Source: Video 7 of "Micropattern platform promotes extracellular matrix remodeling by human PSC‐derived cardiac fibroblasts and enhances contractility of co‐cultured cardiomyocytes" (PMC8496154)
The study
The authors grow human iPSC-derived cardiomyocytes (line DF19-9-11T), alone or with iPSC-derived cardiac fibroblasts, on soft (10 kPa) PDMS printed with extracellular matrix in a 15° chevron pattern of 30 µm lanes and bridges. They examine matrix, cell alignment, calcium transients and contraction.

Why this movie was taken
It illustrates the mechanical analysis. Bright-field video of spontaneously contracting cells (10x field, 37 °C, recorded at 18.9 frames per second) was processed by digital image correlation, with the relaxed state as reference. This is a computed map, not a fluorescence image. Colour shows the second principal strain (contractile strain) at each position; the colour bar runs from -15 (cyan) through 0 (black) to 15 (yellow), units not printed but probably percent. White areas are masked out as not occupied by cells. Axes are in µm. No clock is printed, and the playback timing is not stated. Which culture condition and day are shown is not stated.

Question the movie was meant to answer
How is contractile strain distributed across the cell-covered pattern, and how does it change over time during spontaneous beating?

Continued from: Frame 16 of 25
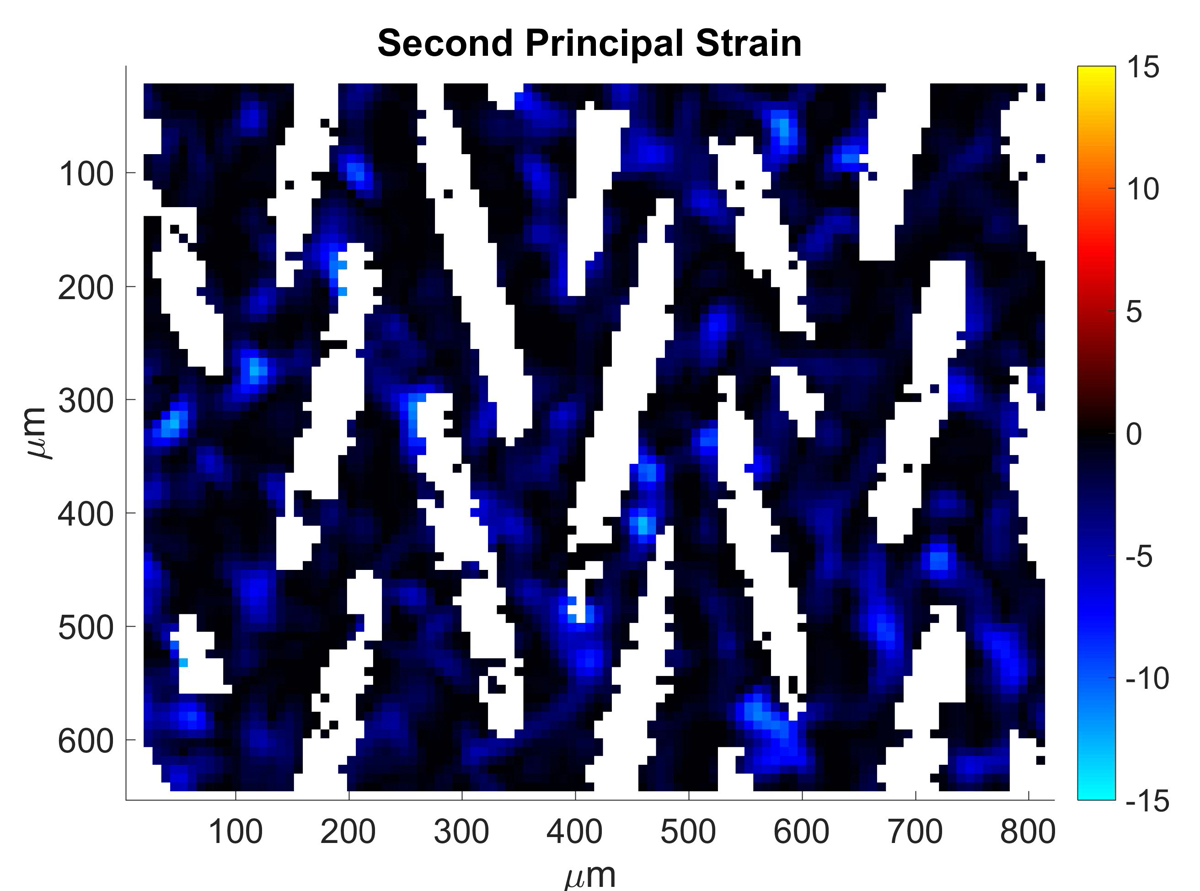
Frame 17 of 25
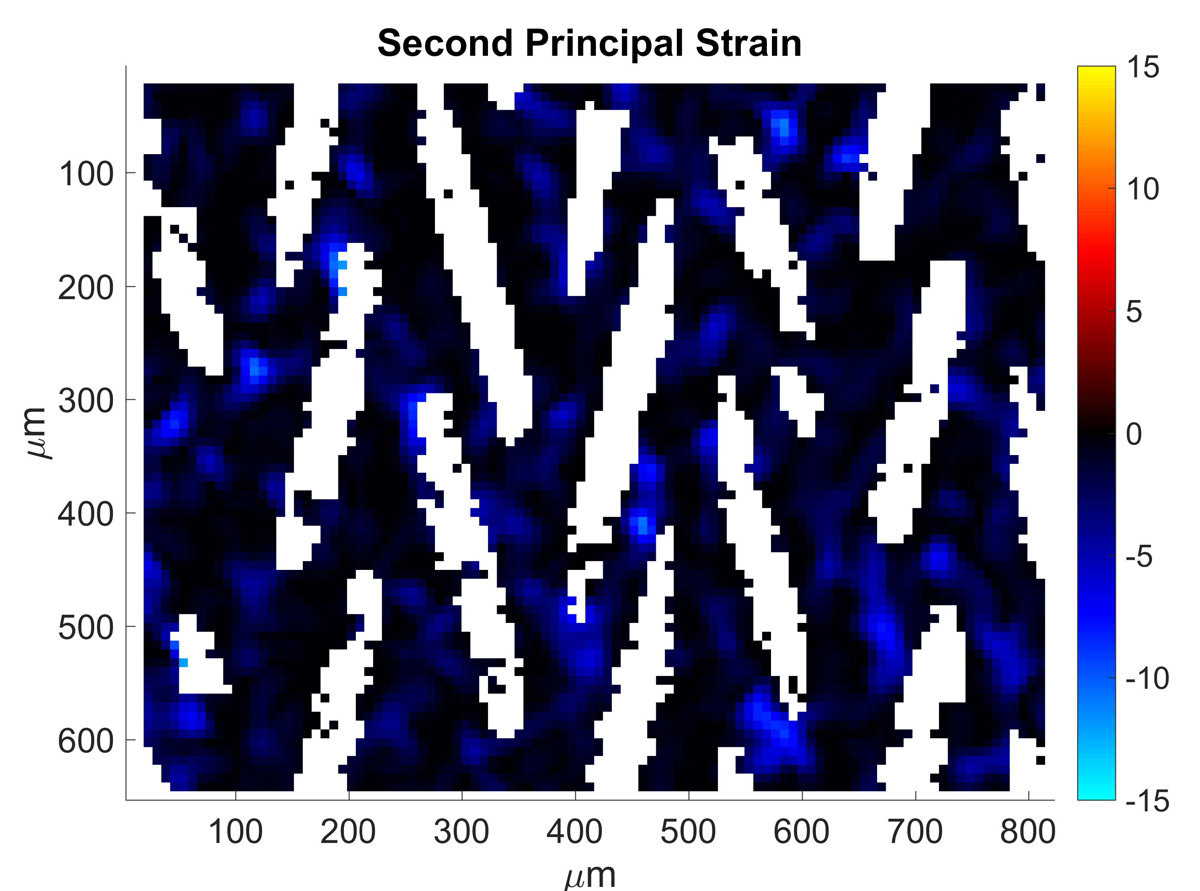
The cardiomyocytes continue to relax together: shortening eases again at most foci, with the left-edge sites and the small focus above the lower-right gap losing strain clearly. Calcium removal is probably still reducing the number of attached crossbridges, while elastic recoil of the cells and substrate restores length.

The lower of the paired foci at the central junction, singled out last time as slow, now weakens markedly, although it remains among the strongest sites. That favours deeper peak shortening over locally delayed calcium clearance as the reason for its residual strain. Release is still not uniform: the oblique bands in the lower-right lanes change less, and a few points right at gap edges stay strong, though correlation is least reliable there.

Strain has now declined over about four frames, roughly 0.2 s if each map is one camera frame, and recovery is still partial. Shortening reached high strain in fewer frames, so the earlier suggestion that relaxation is the slower phase is strengthened.

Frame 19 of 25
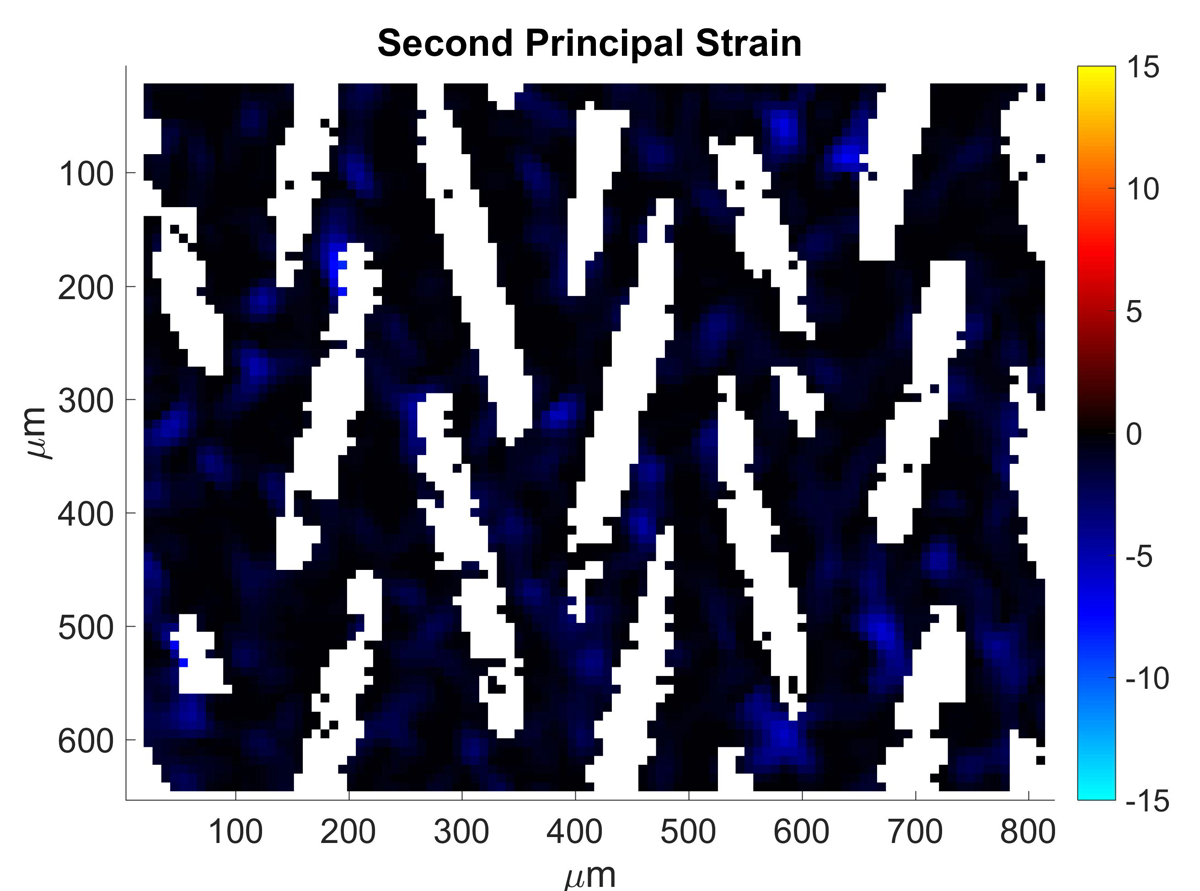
The cardiomyocytes are in late relaxation. Shortening falls in both frames of this interval, and nearly all the former foci are now weak, around -7 or less; average strain is about a quarter of its peak. Cytosolic calcium is probably approaching its resting level, leaving few force-producing crossbridges, so elastic recoil of the cells and the soft substrate can restore most of the remaining length.

Several of the strongest sites lose most: the lower focus at the central junction fades to little more than its surroundings, and the left-central gap tip also drops. The oblique bands in the lower-right lanes ease too but still lag, with nearly half their peak strain left, and the upper-right site beside a gap keeps about half of its own. Relaxation is thus shared but not simply scaled by peak shortening, because local cells or local recoil also set its pace.

One modest spot, beside the tip of the long gap left of centre, barely changes at about -5, well above the resting noise. It may recover slowly or be a local displacement. Recovery is incomplete after about six frames, roughly 0.3 s if each map is one camera frame.

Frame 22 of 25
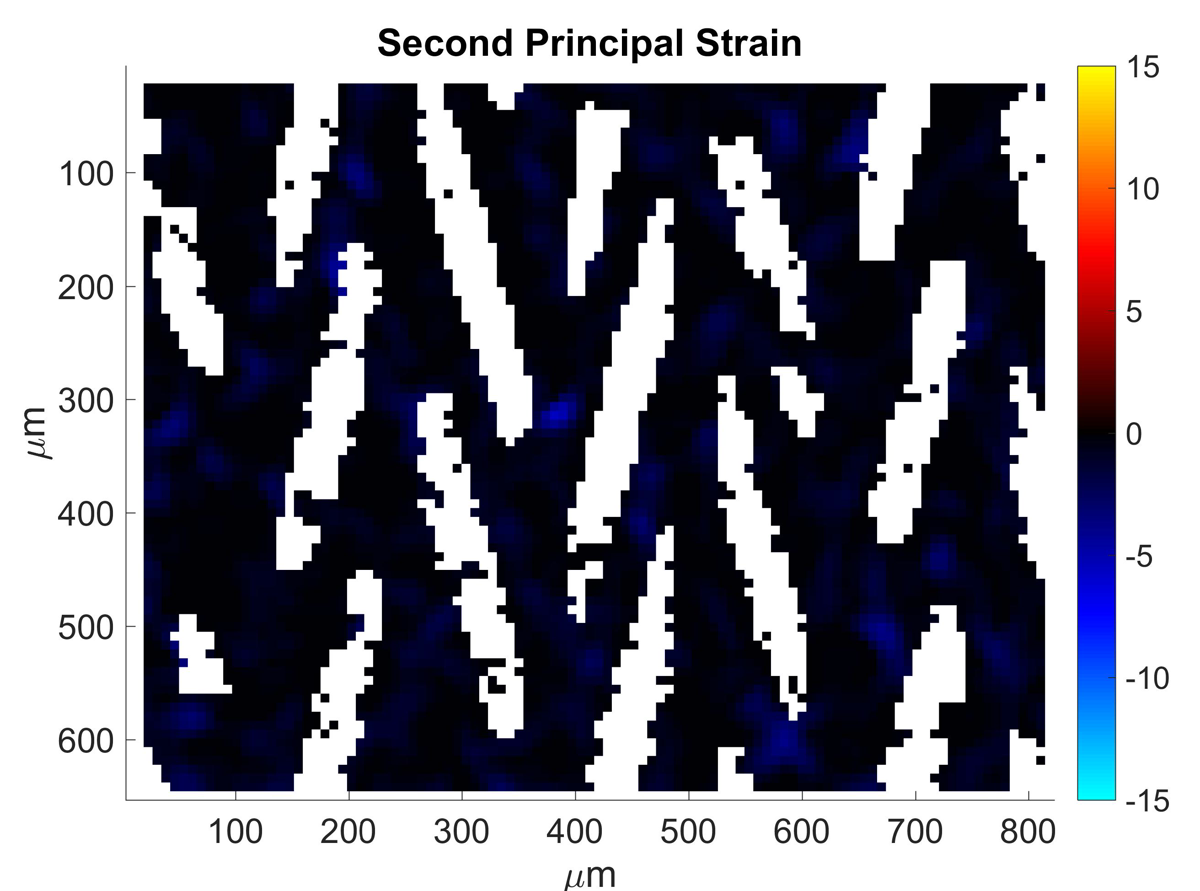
The cardiomyocytes are finishing relaxation in a slowing tail. Strain fades a little more at nearly all former foci, including the upper-right sites, the left-central gap tip and the lower-right lanes, but each step is smaller than in mid-relaxation and the last is slight. Few force-producing crossbridges probably remain. The tail could reflect the last slow calcium removal, or viscous delay as cells and matrix recoil, and strain cannot separate these.

The remaining weak shortening, about -5 or less, largely keeps the map of the contraction instead of shifting like the resting noise, so the same sites are still returning to rest length. The spot beside the tip of the long gap left of centre does not fade and is now the strongest of all. It may recover slowly, or be a local tracking offset.

Relaxation has lasted about nine frames, roughly 0.5 s if each map is one camera frame, clearly longer than shortening took. No new beat has begun.

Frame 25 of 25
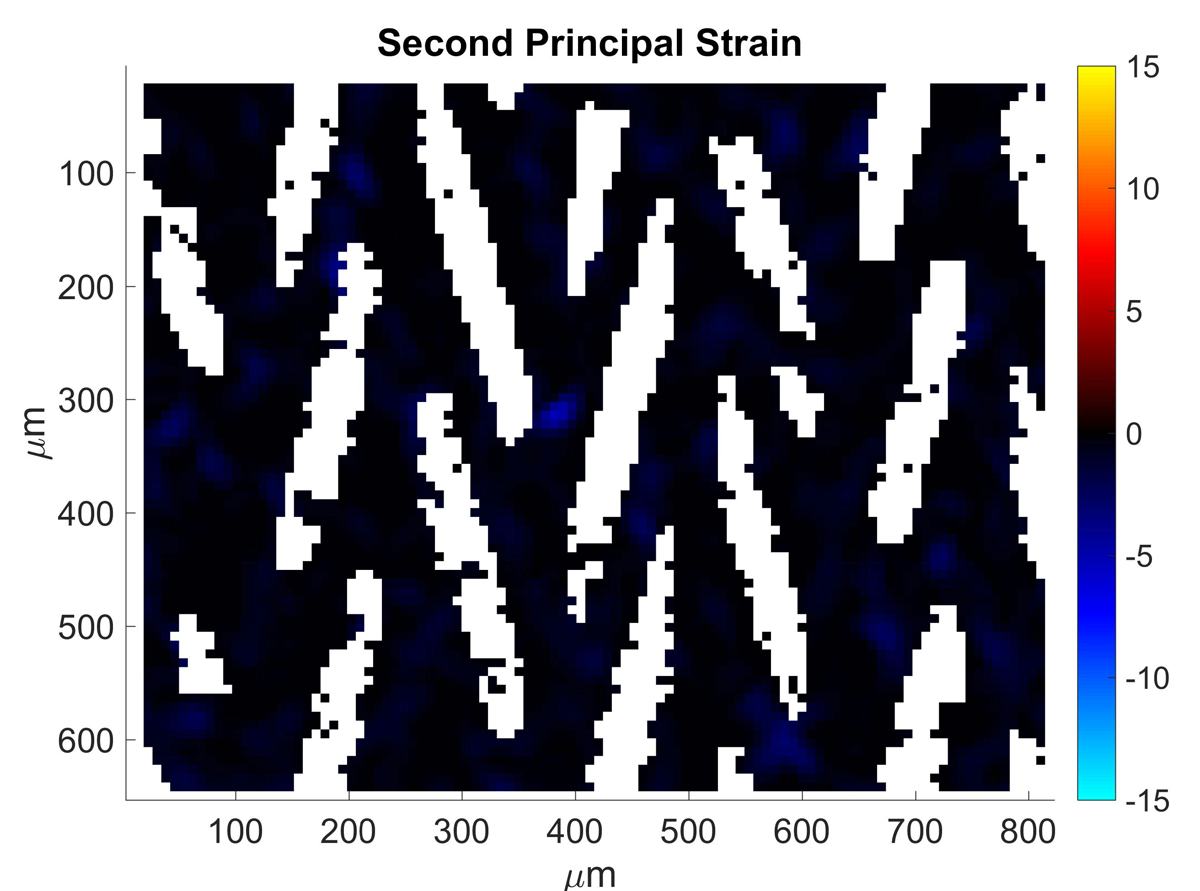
The cardiomyocytes have nearly returned to rest length, and the relaxation tail is almost flat. Upper-right sites and the lower-right lanes ease slightly, but elsewhere change is close to frame-to-frame variation. Few crossbridges are probably still producing force, and the last recovery may be viscous creep of cells and matrix.

Faint strain, mostly weaker than -4, still marks the old foci, so the network has not fully regained its reference shape. The spot beside the tip of the long gap left of centre hardly changes. This steadiness favours a lasting small displacement or tracking offset over slow calcium removal, which should have let it keep fading.

If each map is one camera frame, relaxation has taken at least 0.6 s, against about 0.2 s for most shortening. No second beat begins, so the movie gives no beat rate. Across this one beat, shortening was nearly synchronous in time but patchy in space, concentrated at foci that largely kept their positions.

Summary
Human iPSC-derived cardiomyocytes, joined in a chevron network on soft PDMS, complete most of one spontaneous beat. Probably, gap junctions spread an action potential, calcium rises and myosin shortens the cells against the substrate; calcium removal and elastic recoil then restore length. None of these steps is measured here.

Times assume one map per camera frame (about 53 ms); the bright-field recording of this same beat (Video S06) advances frame for frame with the map. The cells rest through frame 4, with strain near zero. Shortening appears at scattered sites in frame 5 and deepens quickly, reaching the -15 scale limit at a few foci by frame 7. Most shortening is complete by frame 9, about 0.2 s after onset. Average strain peaks at frame 11 and stays near that level until about frame 13, while individual foci still rise or ease. Relaxation is clear by frame 15, widespread at frames 16–19, and slows into a tail by frame 22. The beat lasts about 0.6 s at half its peak strain. At frame 25, at least 0.6 s after relaxation began, about an eighth of the peak average strain still marks old foci. No second beat begins.

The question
The movie answers clearly for one beat's visible pattern, but only partly for spontaneous beating. Contractile strain is patchy: strong foci lie among weak bands and nearly unstrained areas (frames 7 and 15). At the peak, about a sixth of the mapped area carries half of the total strain. Strain rises almost together across the field (frames 5–7), plateaus with local differences (frames 9–13), then declines gradually, mostly in place (frames 15–25), although a few gap-edge sites deepen until frames 16–17.

With no second beat, it cannot show rate, rhythm or whether the pattern repeats. No wavefront is resolved, and scale saturation hides some peaks. The foci are about as wide as the 31 µm correlation window used in a related analysis (PMC9127198), and the masked gaps lie roughly 20 µm off those in bright field, so positions beside gaps are approximate and some quiet area may be bare substrate. Strain direction, stretch, force, calcium and cell identity are not shown, and there is no comparison between culture conditions.

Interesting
First, foci peak at different times. A lower-left focus is strong at frame 7 but weaker by frame 15, an upper-right site peaks near frame 13, and two edge sites peak at frames 16–17 while the rest relax. Early cells may yield as slower neighbours shorten. In other work, a model of hiPSC cardiomyocytes had strongly activated cells stretching weaker ones, and real monolayers gave simple twitches on soft gels but multiphasic contraction on rigid surfaces (PMC9299844). I am fairly sure of the timing difference, but not its cause; simultaneous calcium and strain imaging over many beats would test it.

Second, the foci follow no obvious pattern geometry: they are no closer to gap ends than the rest of the tissue. Local myofibril strength or alignment, or adhesion, may matter more than the printed shape. In the bright-field recording, a coarse estimate has quiet areas lengthening by about 1% as foci shorten, so some may be stretched rather than idle. Confidence is moderate; sarcomere and fibroblast staining registered to strain maps would help.

Third, a spot beside the tip of the long gap left of centre shortens with the beat but stays near -5 at frame 25. The bright-field recording shows the same lasting shift, so it is probably not just a fault of one analysis. It could be slow viscoelastic recovery, lasting displacement or moved debris. Confidence is low; longer recording, substrate beads and a fresh resting reference would help.

